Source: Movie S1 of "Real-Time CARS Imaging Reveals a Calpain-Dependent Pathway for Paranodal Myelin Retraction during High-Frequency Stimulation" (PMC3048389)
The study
The authors keep strips of ventral spinal cord white matter from adult guinea pigs alive in a recording chamber, stimulate them electrically, and image the myelin at nodes of Ranvier (the gaps between neighbouring myelin segments) while also recording compound action potentials.

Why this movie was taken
It is part of the basic description of how myelin next to the node (paranodal myelin) behaves during high-frequency stimulation. The tissue is unlabelled and receives 200 Hz stimulation; the caption gives 20 min. The single grayscale panel is epi-detected CARS (coherent anti-Stokes Raman scattering) signal tuned to CH2 stretching at 2840 cm−1, so lipid-rich myelin is bright; the axon membrane is not resolved by this method. The chamber is perfused with oxygenated Krebs' solution from a 37°C bath. The methods describe 1 s frames taken every 20 s during stimulation and for 45 min afterwards, but the interval for this 120-frame file is not stated. There is no printed clock or scale bar.

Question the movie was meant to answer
Does the shape or position of the paranodal myelin change during 200 Hz stimulation, and if so when and on which side of the node?

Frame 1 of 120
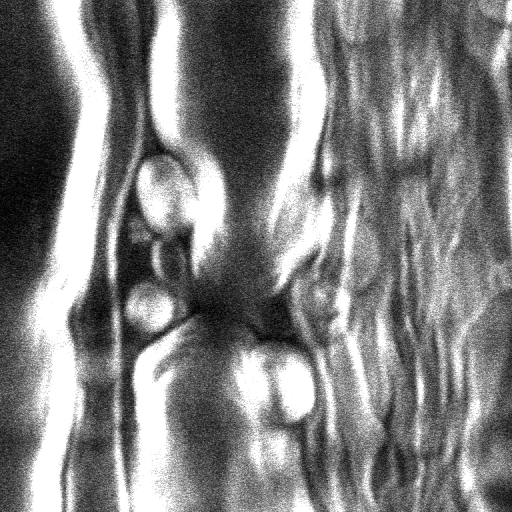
A large spinal axon is crossing a node of Ranvier, where two oligodendrocyte myelin segments end and leave a short stretch of axon membrane uncovered. The lipid-packed myelin forms bright walls around the dark axoplasm. Above and below the node these walls turn inward as the fibre narrows, leaving a dark, myelin-free gap between them. In central axons generally, sodium channels cluster at the node and regenerate each spike. On either side, paranodal loops grip the axon through Caspr/contactin–neurofascin-155 junctions, limiting current leak and keeping Kv1 potassium channels apart, under the juxtaparanodal myelin. None of these molecules is visible here.

Firing at 200 Hz loads the axon with sodium, raises potassium outside it and may let in calcium, so the experiment asks whether this stress loosens or moves the paranodal myelin.

At this starting point both segments still converge on a narrow gap, so the node looks broadly intact, though not symmetrical. The upper segment bows into the axon on one flank, beside a rounded lipid-rich body, and the lower segment has paired rounded profiles on the opposite flank. These could be myelin folds, small neighbouring fibres or earlier preparation damage; one frame cannot decide. They are the baseline against which any retraction must be judged.

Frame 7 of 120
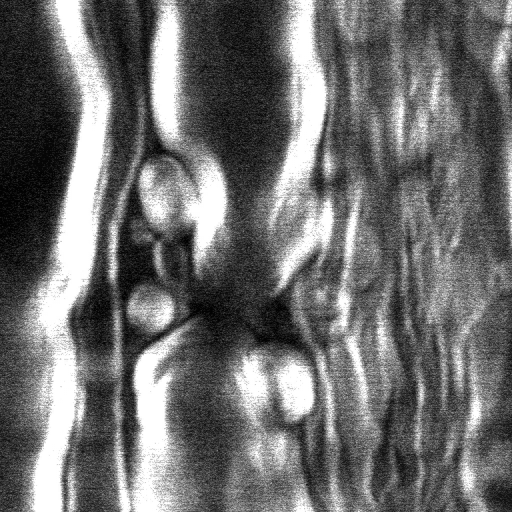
The paranodal myelin is holding its position. Both segments still end where they did at the start: the upper segment's tapering tips and the lower segment's inward-turned edge border the same narrow gap, and the rounded lipid-rich profiles on either flank have neither swollen nor moved. If stimulation is already running, any early sodium, potassium or calcium load has not yet visibly loosened or displaced the myelin. That fits paranodal attachments that still hold, though CARS cannot show the junctions themselves, and small shifts of individual loops could go undetected.

The myelin is slightly dimmer, but so are the neighbouring fibre and the surrounding tissue, so a small focus or signal change is more likely than lipid loss at this node. The stability also suggests that the bowed upper flank and the rounded profiles were there beforehand, rather than being part of a fast response under way. If retraction comes, it needs longer than this opening period.

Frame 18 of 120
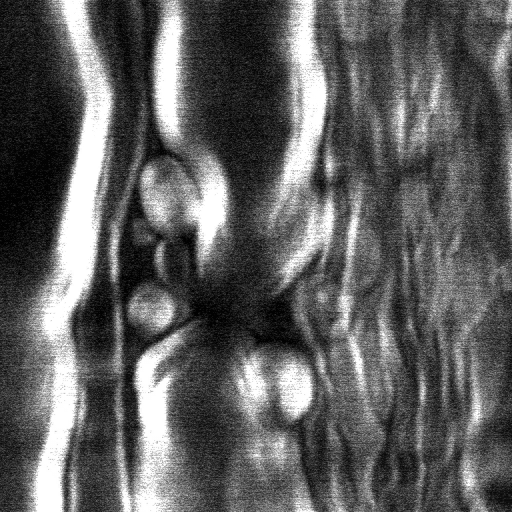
The upper segment's paranodal myelin is only beginning to draw back, and barely. Towards the end of this interval the thick, bright core of its myelin stops slightly short of where it did on both flanks, by roughly a twentieth of the gap once overall brightness is allowed for. The slender strand beyond it, on the flank facing the paired profiles, and the lower segment's inward-turned edge still border the same narrow node. The small sideways displacement is shared with the neighbouring fibre, so tissue drift explains that part, but drift along the axon is too small and in the wrong direction to shorten the upper myelin. The rounded bodies keep their size.

If the file spans the captioned 20 min evenly, this is about 3 min in, and 200 Hz stimulation from the start would already have delivered tens of thousands of pulses. Ion pumps and glial potassium uptake may still be containing the load, while the first loops nearest the node loosen. CARS cannot show the junctions, nor whether this axon follows every pulse, and a small focus change could mimic so slight a shortening. The response is therefore gradual or delayed, not immediate.

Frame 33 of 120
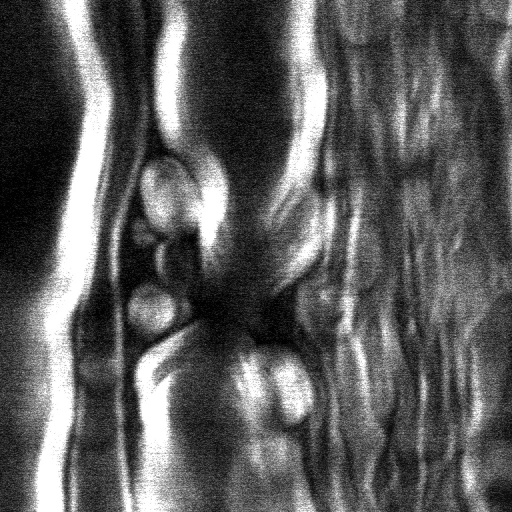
The upper segment's paranodal myelin is now pulling back from the node on both flanks. On the bowed flank the bright finger ends nearer the rounded body, and the strip of it facing the space outside the axon thins away; on the flank facing the paired profiles the thick core of the outer strand shortens. At matched brightness each loses roughly a tenth of the original gap, while the adjacent rounded body barely moves and the wall farther from the node keeps its thickness. The inner strands on the second flank also dim, with darker space opening between them, as if loops were separating in groups. The slender outermost strand still reaches its old end point.

The lower segment's inward-turned edge moves no farther than the rounded body beside it, so it has not retracted. The outer of its paired profiles tilts by about ten degrees. A thin process beside the node changes outline too, so a small focus change may contribute.

In guinea pig cord exposed to glutamate, the same imaging showed paranodal myelin splitting and then retracting through calcium and calpain (PMC2725320). Ionic load from firing could act similarly here, but no ion or enzyme is reported.

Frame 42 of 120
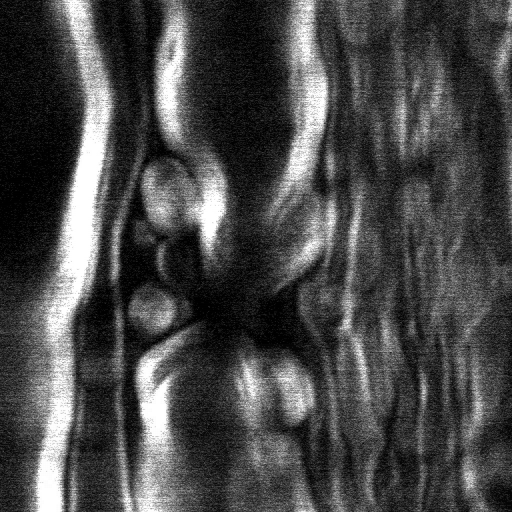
The upper segment's compact myelin opens a small internal gap that travels away from the node. Early in the interval a lipid-poor slit appears within the wall on the bowed flank, close to the bend beside the rounded body. It then moves steadily along the wall into the internode, covering about half an axon width, and becomes longer and clearer as it goes. The myelin on either side of it stays bright, so this is not general signal loss.

The slit is probably fluid between lamellae or in a cytoplasmic pocket, squeezed along the sheath as the paranode changes shape. An oblique split that already existed, passing through the focal plane while the tissue tilts slightly, would also appear to travel in one direction.

At the node, the thick core facing the paired profiles continues to shorten, by about a twentieth of the original gap, while the finger on the bowed flank pauses. The slender outermost strand holds almost the same end point, and the lower segment's edge moves only with neighbouring bodies. Its outer paired profile stays oblique. Retraction is therefore uneven between the flanks of the same segment.

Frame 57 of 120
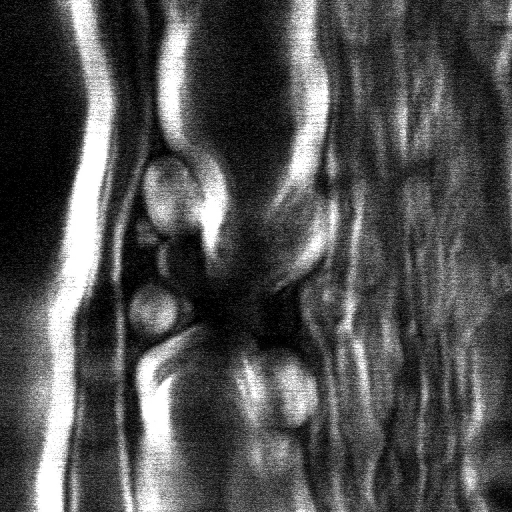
The upper segment's paranodal myelin keeps receding on the flank facing the paired profiles, while the finger on the bowed flank holds. The thick core of the outer strand shortens by a further fifteenth or so of the original gap. The inner strands lose about a fifth of their signal at matched brightness, leaving a darker space between them and the outer strand. The slender outermost strand still reaches almost its old end point, so it now marks where thicker myelin used to lie. Loops or lamellae may be detaching in groups, inner ones ahead of the outermost.

The lipid-poor slit continues along the bowed flank's wall away from the node, opens towards the axon-facing side and is then lost, leaving continuous bright myelin behind it and a fainter, forked stretch farther back. A fluid pocket could have drained or moved on, but a split passing through a changing focal plane fits at least as well.

The lower segment's edge moves only with its neighbours. Its outer paired profile looks slightly rounder and its node-facing end lies a little farther back, partly through shared drift. If the file evenly spans 20 min, nearly half of it has passed.

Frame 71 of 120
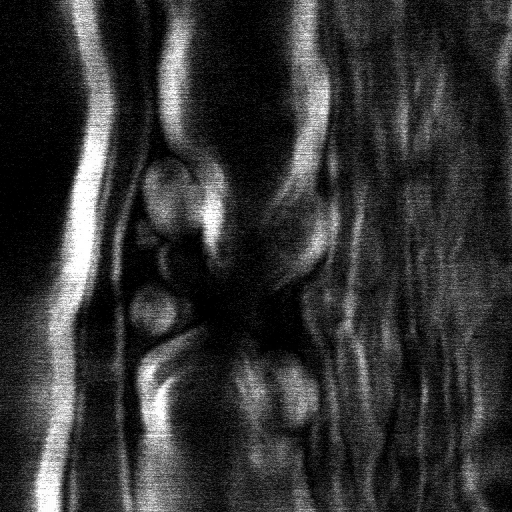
The retraction slows. On the bowed flank the upper segment's finger begins to shorten again, and on the other flank the core of the outer strand moves back only slightly; each loses just a few hundredths of the original gap. The slender outermost strand and the lower segment's inward-turned edge scarcely change relative to their neighbours. The final dimming also affects the large neighbouring fibre and surrounding tissue, so it reflects signal or focus, not lipid loss, and would exaggerate the retreat if brightness were not matched.

The space between the lower segment's paired profiles darkens a little more than the profiles beside it. At the shoulder where the lower wall turns towards the node, a lipid-poor cleft that was already there becomes slightly clearer, leaving the inner layer as a more distinct curved strand. Fluid may be parting the lamellae, or a small focus change may be revealing existing folds.

The slit in the upper wall does not return. If the file spans 20 min evenly, about 12 min have passed, with the upper myelin already well short of its starting position. The remaining attachments probably still anchor most of the sheath, but CARS does not show them.

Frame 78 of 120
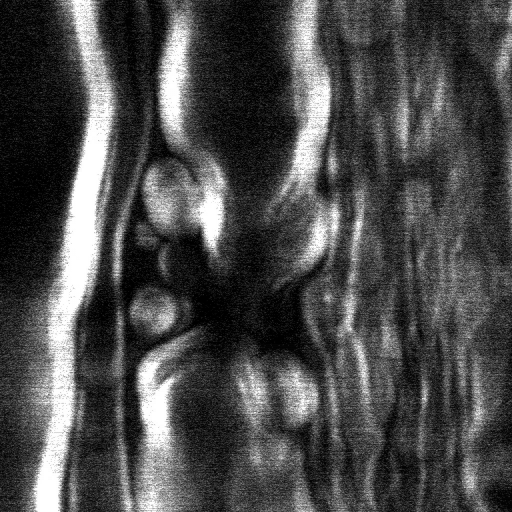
The paranodal myelin pauses where the earlier retraction left it. Over this short interval neither flank of the upper segment moves by more than a hair, and the lower segment's inward-turned edge keeps its relation to the rounded body beside it. The rounded lipid-rich bodies and paired profiles keep their size and spacing. The myelin brightens here together with the large neighbouring fibre, which supports reading the earlier dimming as a signal or focus change: the lost brightness returns to the walls, but the retracted ends do not advance again.

The cleft at the lower segment's shoulder stays open without lengthening, and the curved inner strand beside it remains visible. A stable fold or a pocket that is no longer filling explains this as well as continuing fluid entry would.

If the file spans 20 min evenly, about 13 min have passed. Retraction that advances and pauses could mean that attachments fail in batches while the surrounding myelin resists, but this is a guess; nothing here reports the junctions.

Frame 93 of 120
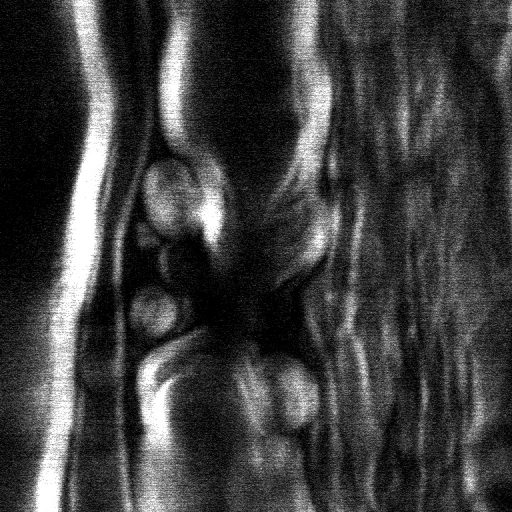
The upper segment's paranodal myelin resumes its retreat, now on both flanks. The bright finger on the bowed flank and the thick core facing the paired profiles each draw back by about another fifteenth of the original gap. The slender outermost strand, which had outlasted the core, also begins to shorten more clearly. The wall farther from the node stays put and the rounded body beside the finger keeps its size, so the movement is confined to the paranode. It also runs against the slight drift of the surrounding tissue.

The lower segment behaves differently. Its inward-turned edge moves only with neighbouring bodies, and the node-facing end of its outer paired profile shifts back slightly. The shoulder cleft stays open with its inner layer as a curved strand, whether the myelin is brighter or dimmer, so dimming does not create it.

If the file spans 20 min evenly, about 15–16 min have passed. Losing part of the myelin cover should expose more axon membrane beside the upper segment. In modelled axons, widening the node slows conduction, and loosening the paranodal seal slows it further (PMC3701069). The axon membrane and its spikes are not visible here.

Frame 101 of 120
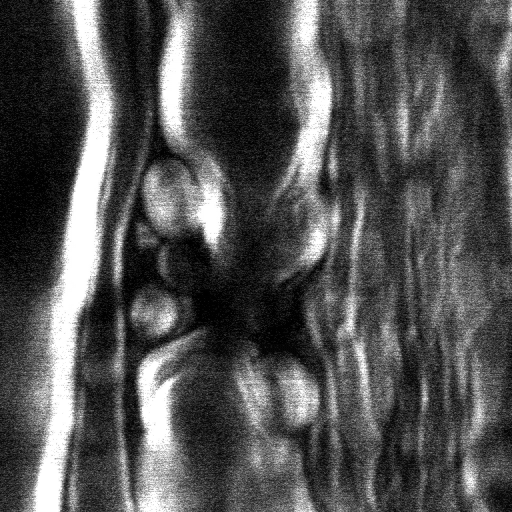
The upper segment's paranodal myelin creeps back only slightly further. The finger on the bowed flank and the slender strand opposite each shorten by a few hundredths of the original gap, close to the limit of what can be measured, while the thick core beside the slender strand holds. The lower segment's inward-turned edge stays with its neighbours, and the rounded lipid-rich bodies keep their size and spacing. The myelin brightens together with the large neighbouring fibre, so this is a signal change, not lipid gain.

The cleft at the lower segment's shoulder stays open but neither widens nor lengthens, and the fine strands in the upper segment's tapering end persist too. Steady fluid entry between lamellae should have kept enlarging the cleft, so a stable fold or a pocket that has stopped swelling fits better.

If the file evenly spans 20 min, nearly 17 min have passed. In this tissue, calcium entry and calpain drive paranodal retraction under glutamate, and a calpain inhibitor reduces it (PMC2725320). The slow, stepwise retreat here is compatible with that route, but equally with mechanical or osmotic loosening.

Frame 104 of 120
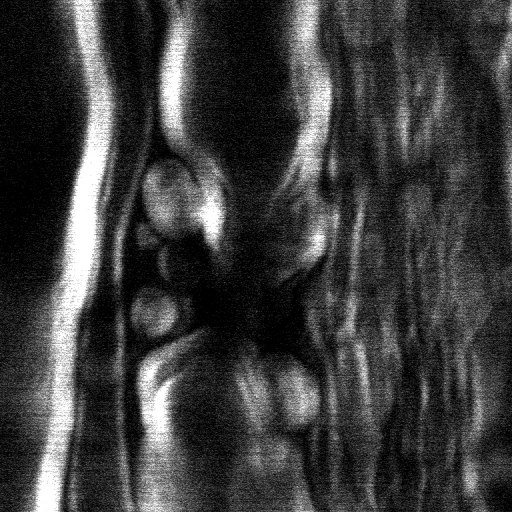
The paranodal myelin did not visibly move over this short interval. The upper segment's shortened ends and the lower segment's inward-turned edge border the same widened gap as three frames before, and the rounded lipid-rich bodies beside the node keep their size and spacing. All the myelin dims together, including the neighbouring fibre's, so this is a loss of signal and not lipid leaving this node.

The lower segment's shoulder cleft and the strands in its inner paired profile do not lengthen or spread apart. That fits stable folds better than fluid still entering between lamellae, though three frames are too few to exclude slow swelling.

If the file evenly spans 20 min, just over 17 min have passed. The pace of the earlier retreat would give no measurable change over three frames, so this stillness does not show that the attachments have stopped failing or have recovered.

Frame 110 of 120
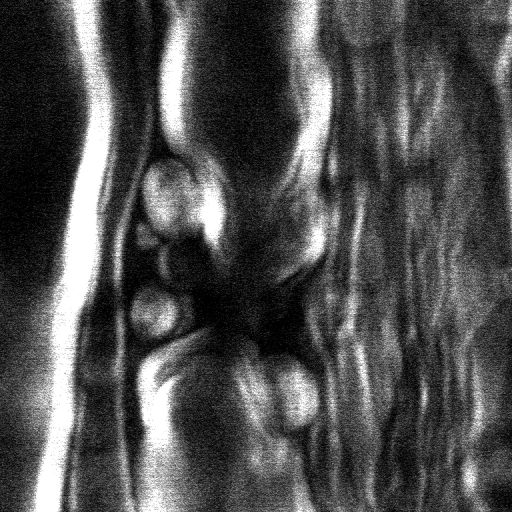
The upper segment's retracted paranodal myelin stays back from the node, with only a trace of further shortening. On its flank facing the paired profiles the slender strand that tapers towards the axon becomes easier to see, though its tip does not advance and may lie slightly farther back. The myelin brightens together with the neighbouring fibre, so more signal explains much of this; it is not myelin growing back over the node. The strand is probably the last outer lamellae or loops still reaching towards the node after the thicker myelin beside them withdrew.

The lower segment's inward-turned edge moves only with its neighbours. The shoulder cleft and the paired profiles keep their outlines and spacing, which favours stable folds over continuing fluid entry between lamellae.

If the file evenly spans 20 min, just over 18 min have passed. Loops that remain attached may be holding the rest of the sheath, or the driving stress may be easing; the movie cannot separate these, and movement outside this optical plane could be missed.

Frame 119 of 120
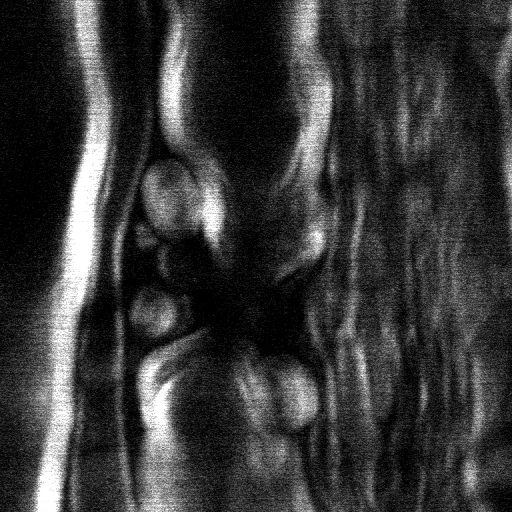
The upper segment's paranodal myelin ends the recording well back from the node. In this last stretch it shortens by no more than a few hundredths of the original gap, without returning towards its starting point. Near the far end of the bowed flank's wall, deep in the internode, a narrow lipid-poor line opens on the axon-facing side in the last few frames. It may be lamellae parting or a split coming into focus. The late dimming is abrupt, uneven across the scan and shared with the neighbouring fibre, so it is signal loss, not lipid loss.

Across the file, the gap between the myelin ends has grown by about half on both flanks. Most of that comes from the upper segment, whose ends moved against the tissue's slight drift. The lower segment's inward-turned edge moved almost entirely with its neighbours; the node-facing ends of its paired profiles receded a little more than drift explains. The tilt of the outer profile has largely relaxed. In this tissue, unstimulated strips kept their paranodes for hours in oxygenated Krebs' solution (PMC2725320), which makes a response to firing plausible, though this movie has no control of its own.

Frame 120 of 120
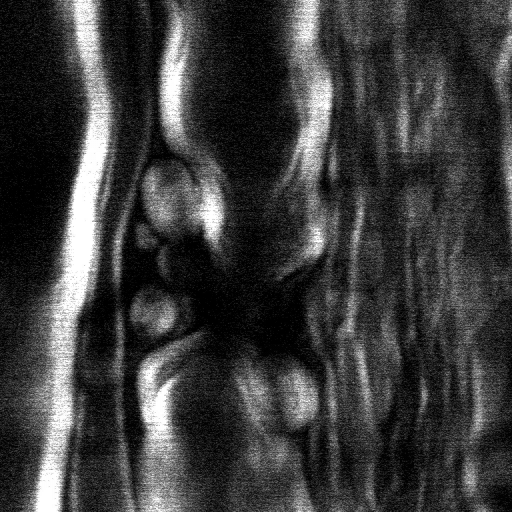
The paranodal myelin did not visibly move over this last single-frame step. The upper segment's shortened ends still stop at the same distance from the lower segment's inward-turned edge, and the shoulder cleft, paired profiles and rounded lipid-rich bodies keep their positions. Slight differences in texture inside these bodies are no larger than scan noise, so they do not indicate swelling or lipid breakdown.

The movie therefore ends with a wider myelin-free gap than it began with, no abrupt detachment in its final moments and no sign of recovery. The retreat came gradually and unevenly, as expected if paranodal anchors fail a few at a time, but the anchors themselves are not visible.

If calcium entry and calpain were cutting them, as in glutamate-exposed cord (PMC2725320), blocking either should keep the gap narrow. Axon and junction labels on the same node would show whether the exposed length is bare membrane and whether potassium channels have been uncovered.

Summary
Two myelin segments flank an exposed nodal axon membrane, where sodium channels regenerate spikes. Paranodal loops normally seal each myelin end to the axon and keep juxtaparanodal potassium channels covered. Over this movie the upper segment's paranodal myelin pulls back slowly and unevenly, and the gap between the myelin ends grows by about half on both flanks. At frame 1 both segments closely border the node. The upper myelin starts to shorten at about frames 15–18 (roughly 3 min if the file evenly spans 20 min) and is clearly shorter by frame 33 (about 5.5 min). The bowed-flank finger then pauses until about frame 62 while the opposite flank keeps receding; both retreat again between frames 78 and 93 and change little after frame 101. The lower segment's inward-turned edge moves almost entirely with the tissue. The walls farther from the node keep their thickness. In glutamate-exposed cord, calcium and calpain drive a similar splitting and retraction, and unexposed strips show none for 5 h (PMC2725320). Sodium, potassium and calcium loading could weaken the loops' anchors here, but none was measured.

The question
Yes, mainly on one side of the node. The upper segment's paranodal myelin changes shape and position on both of its flanks; its ends withdraw by about a third of the starting gap, against the slight tissue drift. On the flank facing the paired profiles the inner strands and thick core go first, and a slender outer strand follows from about frame 42. On the lower side, only the node-facing ends of the paired profiles recede slightly more than drift. Frame 1 against frame 120 shows it best. The movie dims to about half its starting brightness and its first frames are partly saturated, but the retreat remains when brightness is matched. Some focus change is likely, since small profiles beside the node fade, so its exact size is uncertain. Timing is uncertain too: at the methods' 20 s interval, 120 frames would last 40 min and run past the stimulation. Without an unstimulated control or marked stimulus onset, this movie alone cannot attribute the change to 200 Hz firing.

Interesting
1. The upper segment's fan of paranodal strands opens: its inner strands lose more than half their brightness-matched signal, half of it or more by about frame 42–57, and a darker space separates them from the outer strand, whose slender tip outlasts its thick core. Loops may detach in groups, or fluid may enter between them. Moderate confidence. Test with z-stacks, an extracellular dye, and electron microscopy of the same node.

2. A lipid-poor slit appears in the bowed flank's wall near the bend at about frame 36 and travels away from the node until it is lost by frame 57; the lower segment's shoulder cleft becomes modestly clearer up to about frame 78 and then stays. Fluid pockets may form or move between lamellae, or existing splits may pass through focus. Low to moderate confidence. Test with z-stacks and unstimulated controls.

3. The lipid-poor space beside the node widens on the paired-profile flank, mostly by frame 57 and beyond shared drift, while a small ringed profile beside the bowed flank fades. Perinodal glia or small processes may withdraw or swell as potassium rises, or may leave focus. Low confidence. Test with labelled astrocytes, potassium recording and blocked spiking. Labelling Caspr and Kv1 channels would also show whether retraction uncovers potassium channels.

